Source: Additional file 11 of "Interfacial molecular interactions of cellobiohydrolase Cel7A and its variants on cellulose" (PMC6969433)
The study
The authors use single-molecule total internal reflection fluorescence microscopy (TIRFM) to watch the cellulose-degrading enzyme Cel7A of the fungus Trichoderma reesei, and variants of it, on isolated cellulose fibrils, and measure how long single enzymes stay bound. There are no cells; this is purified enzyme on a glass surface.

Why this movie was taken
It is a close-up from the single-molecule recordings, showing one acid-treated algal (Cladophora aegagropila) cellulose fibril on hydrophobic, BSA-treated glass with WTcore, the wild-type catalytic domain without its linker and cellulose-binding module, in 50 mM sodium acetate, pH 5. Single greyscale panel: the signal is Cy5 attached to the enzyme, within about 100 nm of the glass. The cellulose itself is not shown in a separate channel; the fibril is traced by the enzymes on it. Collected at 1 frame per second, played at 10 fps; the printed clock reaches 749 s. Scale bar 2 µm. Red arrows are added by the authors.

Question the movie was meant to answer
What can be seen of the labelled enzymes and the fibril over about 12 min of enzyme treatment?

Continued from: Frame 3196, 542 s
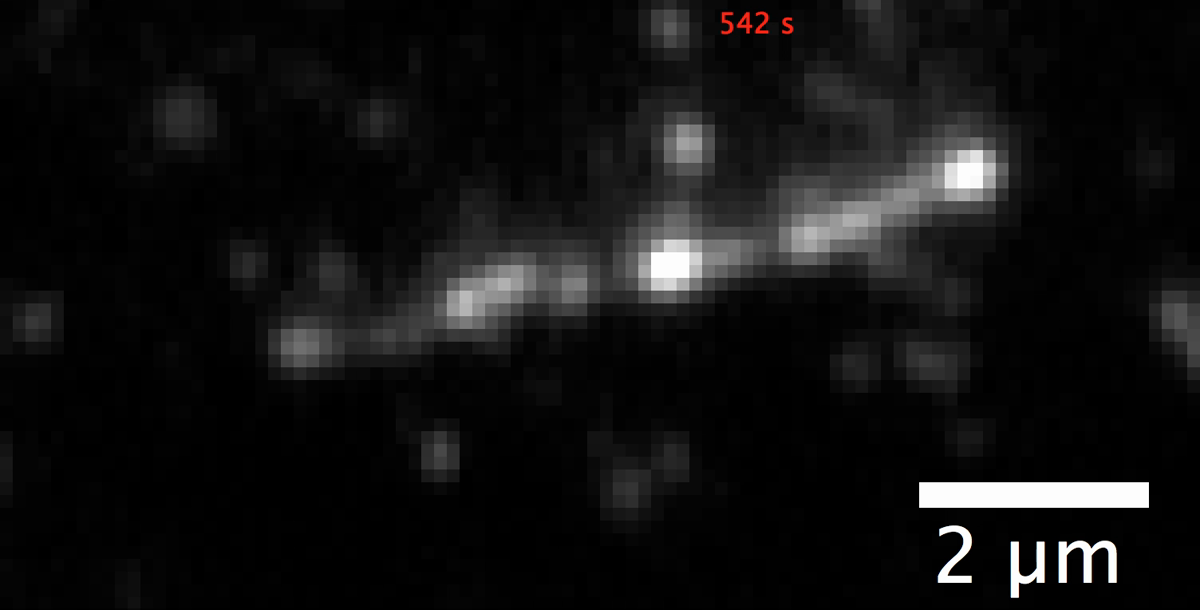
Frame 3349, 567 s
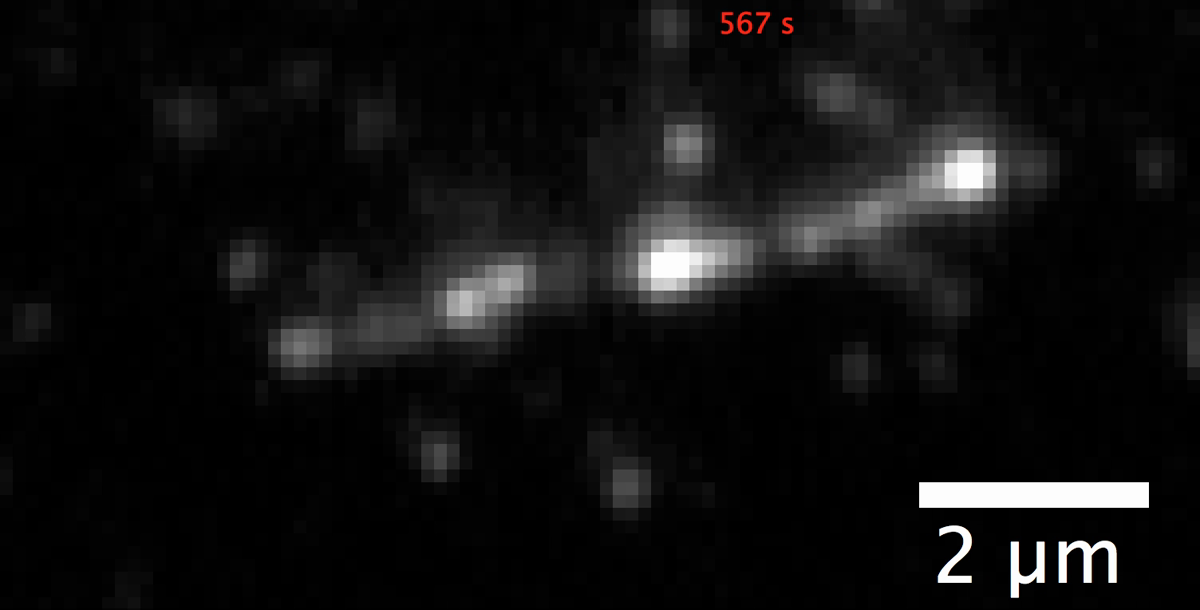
WTcore is lost abruptly from one long-occupied site while it rebinds or recovers at others. The cluster right of centre stays compact and fixed until about 559 s, then loses much of its signal within a few seconds and remains weak at 567 s. No matching signal moves away along the fibril, so release or Cy5 loss is likelier than sliding.

Enzyme just right of the central cluster strengthens again by 567 s, so its earlier loss did not permanently empty that stretch. The long-held site left of centre fades by 567 s, while new signal fills the stretch just inward of the left end.

The left-end cluster flares again at 545-546 s and 549-550 s, each time with its centre slightly inward, and returns to its former position and brightness within a second or two. With the flares of the previous interval, this looks like one site just inside the tip being switched on and off, by short binding or Cy5 blinking, rather than a tip that moves.

The side branch stays faintly marked. A bright glass spot seen from 549 to 551 s is gone by 553 s, a brief nonspecific visit. Both fibril ends hold, so shortening is still not evident.

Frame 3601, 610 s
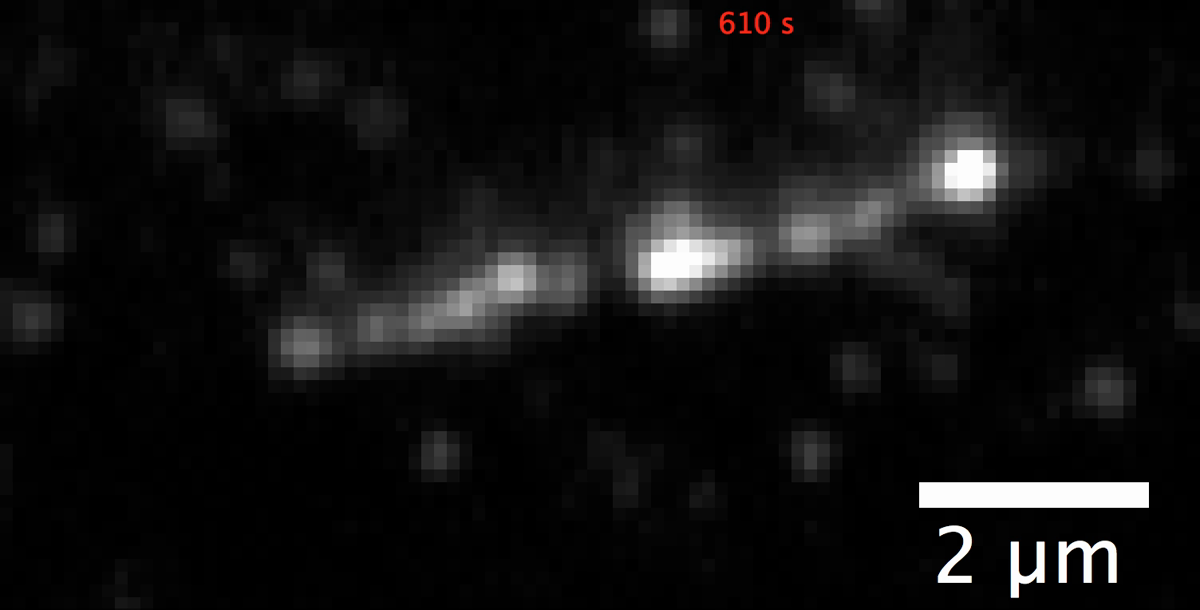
WTcore briefly occupies the usually sparse stretch just right of the central cluster, then leaves it or goes dark. Bound signal bridges this gap at 597 s and it reopens by 603 s, much too fast for an enzyme moving several nanometres per second to clear the stretch. The cellulose there is therefore probably continuous, with few sites that hold enzyme for long.

In the cluster left of centre, the outer part loses signal by 597 s; by 610 s the inner part dominates and enzyme runs more evenly toward the left end. Without a spot that can be followed inward, uneven exchange explains this better than sliding. The long-held site beside it regains signal by 582 s, again consistent with refilling or Cy5 recovery.

The right-end cluster broadens at 610 s, probably through new binding. The site above the central cluster, occupied since about 527 s, drops sharply between 603 and 610 s through release or Cy5 loss. Extra signal beside the left tip at 575 s fades by 589 s, and both fibril ends hold.

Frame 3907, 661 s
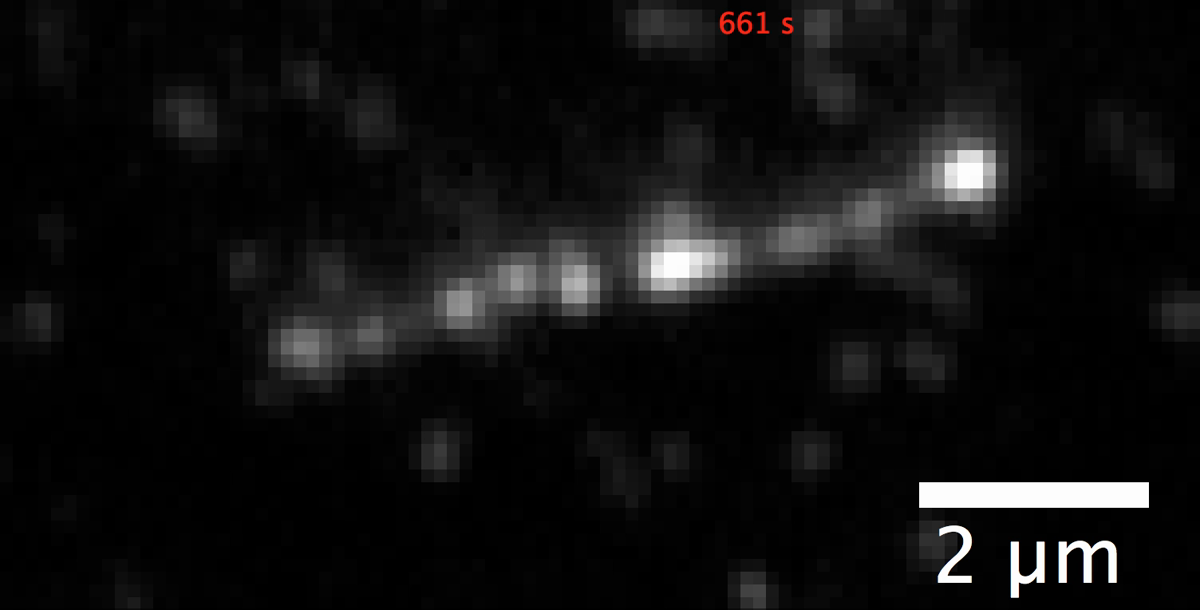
WTcore nearly empties the long-held site left of centre and then reoccupies it, the clearest sign yet that enzymes exchange there. Bound signal is moderate at 618 s, almost gone from about 628 to 637 s, strong from 641 to 652 s, weaker near 656 s and strong again by 659 s. The two strong spells are centred about 0.1 µm apart, so they are probably two different enzymes landing at neighbouring places, although long Cy5 dark states could mimic part of this.

In the neighbouring cluster, the outer part brightens by 615 s, then enzyme is lost from the stretch toward the left end at about 640 s. This leaves distinct spots at sites used before, so selective loss explains the pattern better than enzymes moving apart. A little signal returns near the left end at 661 s.

The sparse stretch right of the central cluster is occupied again from about 628 to 652 s and then fades. A faint spur beyond the right-end cluster disappears after 653 s, and well above the fibril a glass site lights from 630 to 651 s and goes dark. The main clusters at both ends hold, so shortening is still not evident.

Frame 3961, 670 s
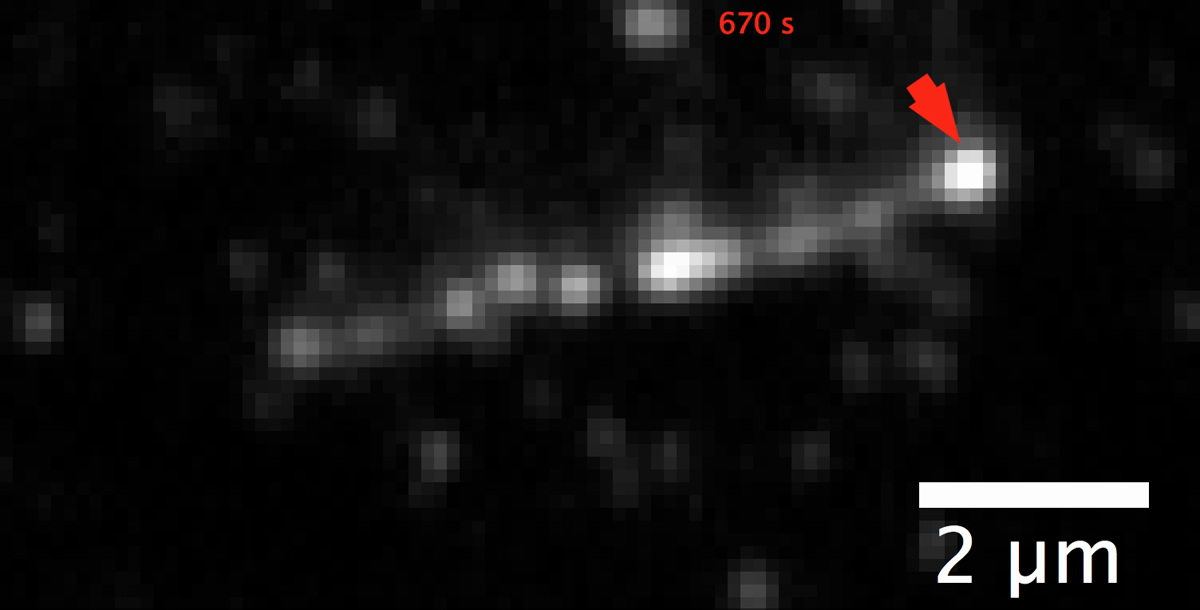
WTcore keeps its main sites occupied over these 9 s, with only minor exchange between them. The authors' arrow, present from 668 s, singles out the right-end cluster. Enzyme there is still bright, compact and in place at 670 s, so nothing has yet visibly changed at that end. Its brightness probably reflects several enzymes crowded at a fibril end or a defect, whether stalled one behind another or repeatedly replaced; these frames cannot separate the two.

Just inward of the left-end cluster, bound signal spreads modestly from about 663 s and weakens again by 670 s, consistent with brief binding or Cy5 blinking. The three spots left of centre keep their spacing, and the refilled long-held site remains occupied, again without visible travel. The side branch stays faintly marked.

Well above the fibril, a glass site that went dark near 652 s lights again at 663 s, at its former place and brightness. A fresh enzyme would not have to match that level, so Cy5 blinking is at least as likely as rebinding. The fibril's traced course shows no break or shortening.

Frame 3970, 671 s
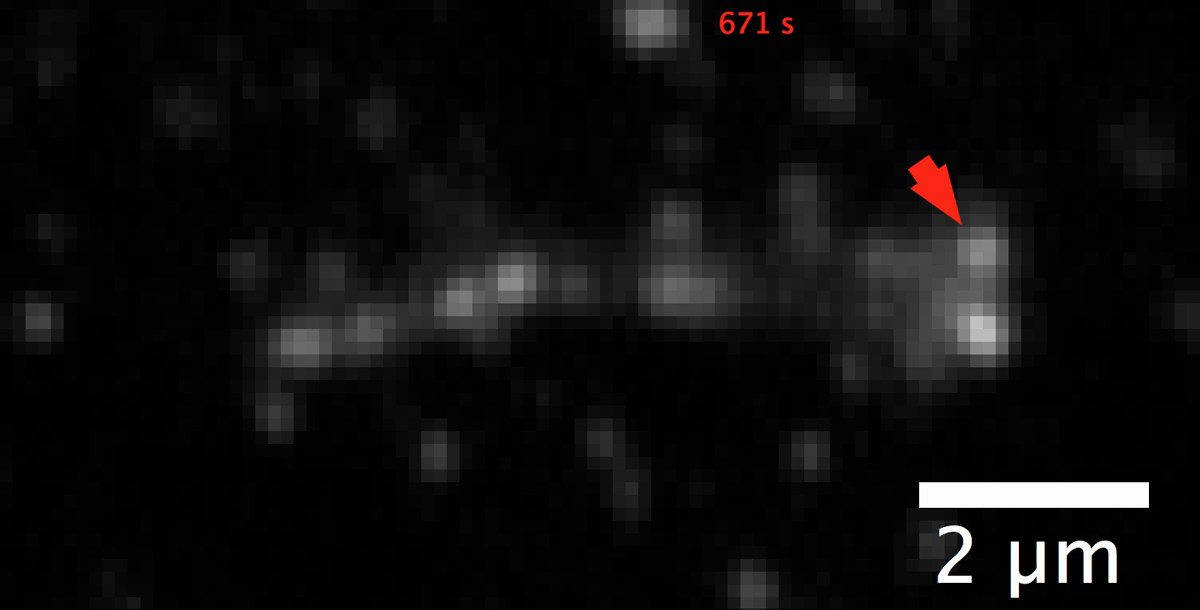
The right part of the fibril has come loose and swung down within 1 s, carrying its bound WTcore. Enzyme signal leaves the right-end site entirely and reappears about 0.7 and 1.4 µm below it, hundreds of times faster than processive travel. Glass-bound spots stay put, excluding field drift, and the left half holds its course. The two spots and the haze between them could be one cluster caught moving during the exposure, or a splayed tip.

The central core moves with the arm, by about 0.2 µm in the same direction, and both new spots lie about 2.6 µm from it, as the old end did. A stiff arm therefore probably turned about a point roughly half a micrometre left of the core, next to the long-held site. That site loses more than half its signal in the same second and the core a similar share, perhaps because cellulose near the pivot lifted out of the evanescent field, or because enzyme was released. Hydrolysis may have weakened the fibril there, but failed attachment to glass could suffice; a complete break is not established.

The lobe above the core stays where it was, which fits enzyme on glass or on separate cellulose better than a frayed part of this fibril.

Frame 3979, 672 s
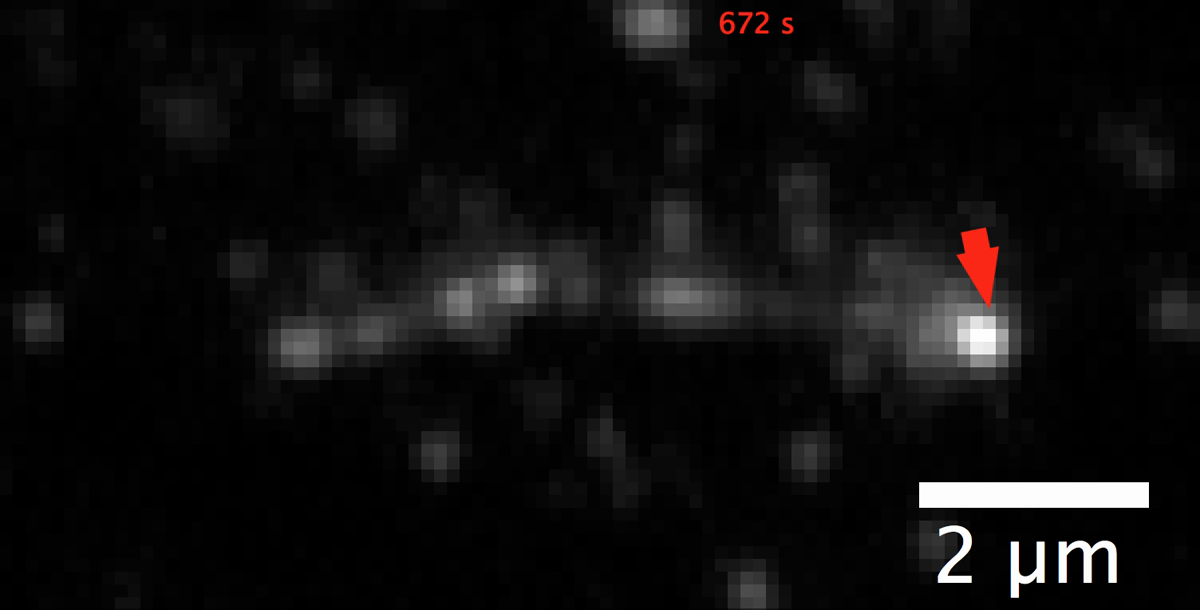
The loosened right arm of the fibril has settled, with its WTcore gathered at one site. The upper of the two spots seen 1 s earlier is gone, while the lower one has barely moved (under 0.1 µm) and regains the brightness the right end had before the swing. This fits one enzyme cluster split between two positions during the previous exposure and now spending the whole exposure in the lower one, so a splayed tip looks less likely and few enzymes were shed.

A line of signal runs from the central core to the tip, still about 2.6 µm away, as an intact arm would give. The haze inward of the tip is no longer a sign of swinging cellulose: its upper edge lies on the course of the old side branch, with the branch's former brightness. The branch has therefore not moved with the arm, so it is probably separate cellulose (or enzymes on glass), and the arm has come to rest across or against its outer part.

The core is now about 0.3 µm from its old position, which puts the pivot about 0.7 µm to its left. WTcore has evidently stayed bound through the swing: the end was displaced rather than digested away. The left half holds its course.

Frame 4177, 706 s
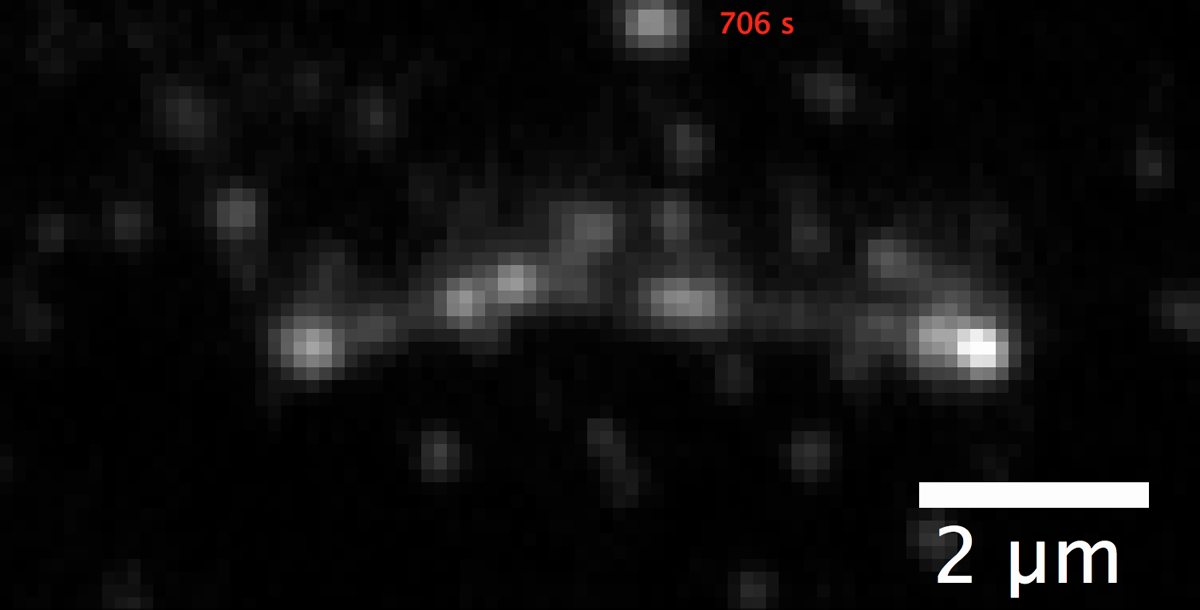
The displaced right arm of the fibril has found a resting place and keeps its WTcore bound. Through 701 s the picture inward of the tip stays the same: the arm forms one line and the unmoved side branch a second, and the two meet near the tip. A stable wedge of this kind needs no swinging or splayed cellulose.

Between about 700 and 706 s the tip moves downward by a little under 0.1 µm, and the central core shifts very slightly the same way. The arm has probably settled a little further, although enzyme gained or lost at the tip could move its centre too. At about 705 s enzyme also lands on the inner part of the side branch, at the wedge's upper edge.

Left of centre, new signal appears by 706 s beside the old long-held site, roughly continuing the slope of the left half. It could mark a loose or broken fibril end, but enzyme landing on glass is equally possible. A faint line of signal still crosses from the left half to the core, so an open break is not seen. The left-end cluster gains enzyme from about 695 s without moving beyond earlier fluctuations, so digestion from that end is not evident.

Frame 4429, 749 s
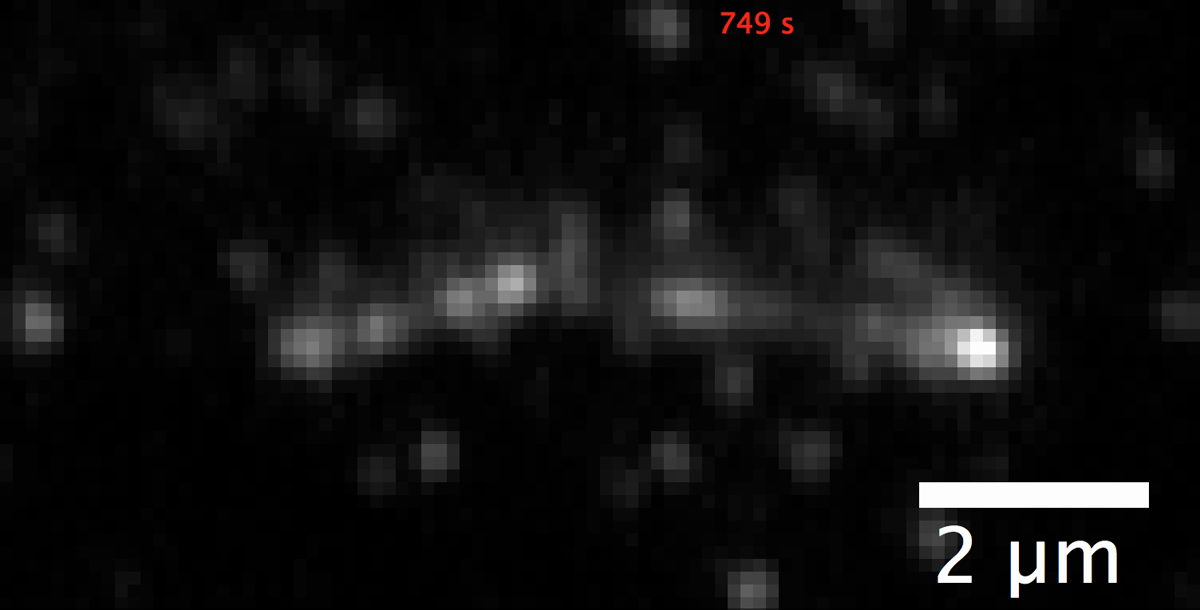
The displaced right arm of the fibril stays at rest to the end of the recording, and WTcore still exchanges beside it. The tip keeps the slightly lower position it took by 706 s, which supports a small second settling of the arm, and the side branch keeps its old course beside it. On the inner part of that branch, the enzyme that landed before 706 s brightens, lasts through 727 s and is gone by 731 s without travelling: a visit of about 25 s ended by release or Cy5 loss.

Left of centre, the spot seen at 706 s fades by 713 s, leaving a faint band about 0.7 µm long across the fibril's line that persists to 749 s. It could be a loose end of the left half flexing between limits, which would fit a break, but enzymes on glass remain possible. Faint signal still joins the left half to the core, so the fibril may be hinged here rather than cut through.

Enzyme accumulates about 0.6 µm inward of the left end from about 732 s, while that end stays put. After about 12 min, the visible outcome is mechanical displacement, without clear shortening from either end; thinning or an internal cut would be invisible here.

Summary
Cel7A threads the end of a cellulose chain into its active-site tunnel and moves along it, releasing cellobiose. This is known from other work, and chemistry is not visible here. WTcore lacks the linker and cellulose-binding module, yet it outlines a fibril about 6 µm long from 10 s.

Until 670 s, WTcore keeps the fibril's course marked while signal rises and falls in abrupt steps at fixed places, such as the spot left of centre that nearly empties at about 628–637 s and is refilled by 641 s. Binding and release explain most changes better than travel, although Cy5 blinking and bleaching contribute. In other work most Cel7A binds without measurable movement and runs average about 40 nm (PMC8390518), too short to see here.

Between 670 and 671 s, the right part of the fibril swings downward with enzyme still bound. By 672 s its tip has settled about 1.4 µm from its old position with its former brightness, and it remains there to 749 s apart from a shift of under 0.1 µm by 706 s. The left half holds its course. Hydrolysis may have weakened the fibril, or its attachment to the glass may simply have failed.

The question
The movie answers clearly what the enzymes and fibril visibly do, but only partly what it means. Labelled WTcore stays concentrated on the fibril for about 12 min, with exchange at fixed sites and brief visits to the glass. The 10, 307 and 498 s frames show the fibril's stable course and changing occupancy. No spot gives a convincing processive track.

The 670, 671 and 672 s frames show the abrupt displacement, and 749 s shows that it lasts. Enzyme moves with the cellulose, so the old end is displaced rather than digested away. Neither end clearly shortens. Cellulose is unlabelled and this movie has no enzyme-free or inactive-enzyme control, so thinning, cutting and the cause of the swing remain unresolved. In the study's recordings of the catalytically impaired E212Q core, sites also receive repeated arrivals, about as often as with WTcore, so reuse of a site does not show that hydrolysis is happening.

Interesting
1. The fibril hinged or broke left of the central cluster. The core moved about 0.3 µm and the tip 1.4 µm, as expected for a stiff arm turning about a point roughly 0.7 µm left of the core, where the long-held site lost more than half its signal. Faint signal still spans that place, which favours a hinge. Confidence in the position is fairly high, in hinge over break low. Dual-colour imaging of labelled cellulose, followed by AFM of the same fibril, would distinguish them.

2. Some sites are reoccupied for minutes, so they may be defects or clustered chain ends that favour binding. Confidence is low to moderate, because spots that look like bare glass, such as one below the central cluster, also flicker on and off many times, and blinking or several dyes per site can mimic refilling. Testing would need two enzyme colours, photostability controls and washout of free enzyme.

3. The side branch kept its place and brightness when the arm swung, so it was probably separate cellulose lying beside the fibril, and the tip came to rest at its outer end. It may have caught the arm. Confidence is moderate that the branch is separate and low that it stopped the arm. Labelled cellulose would show what lies there, and a systematic search for such swings with inactive enzyme would test whether they need hydrolysis.

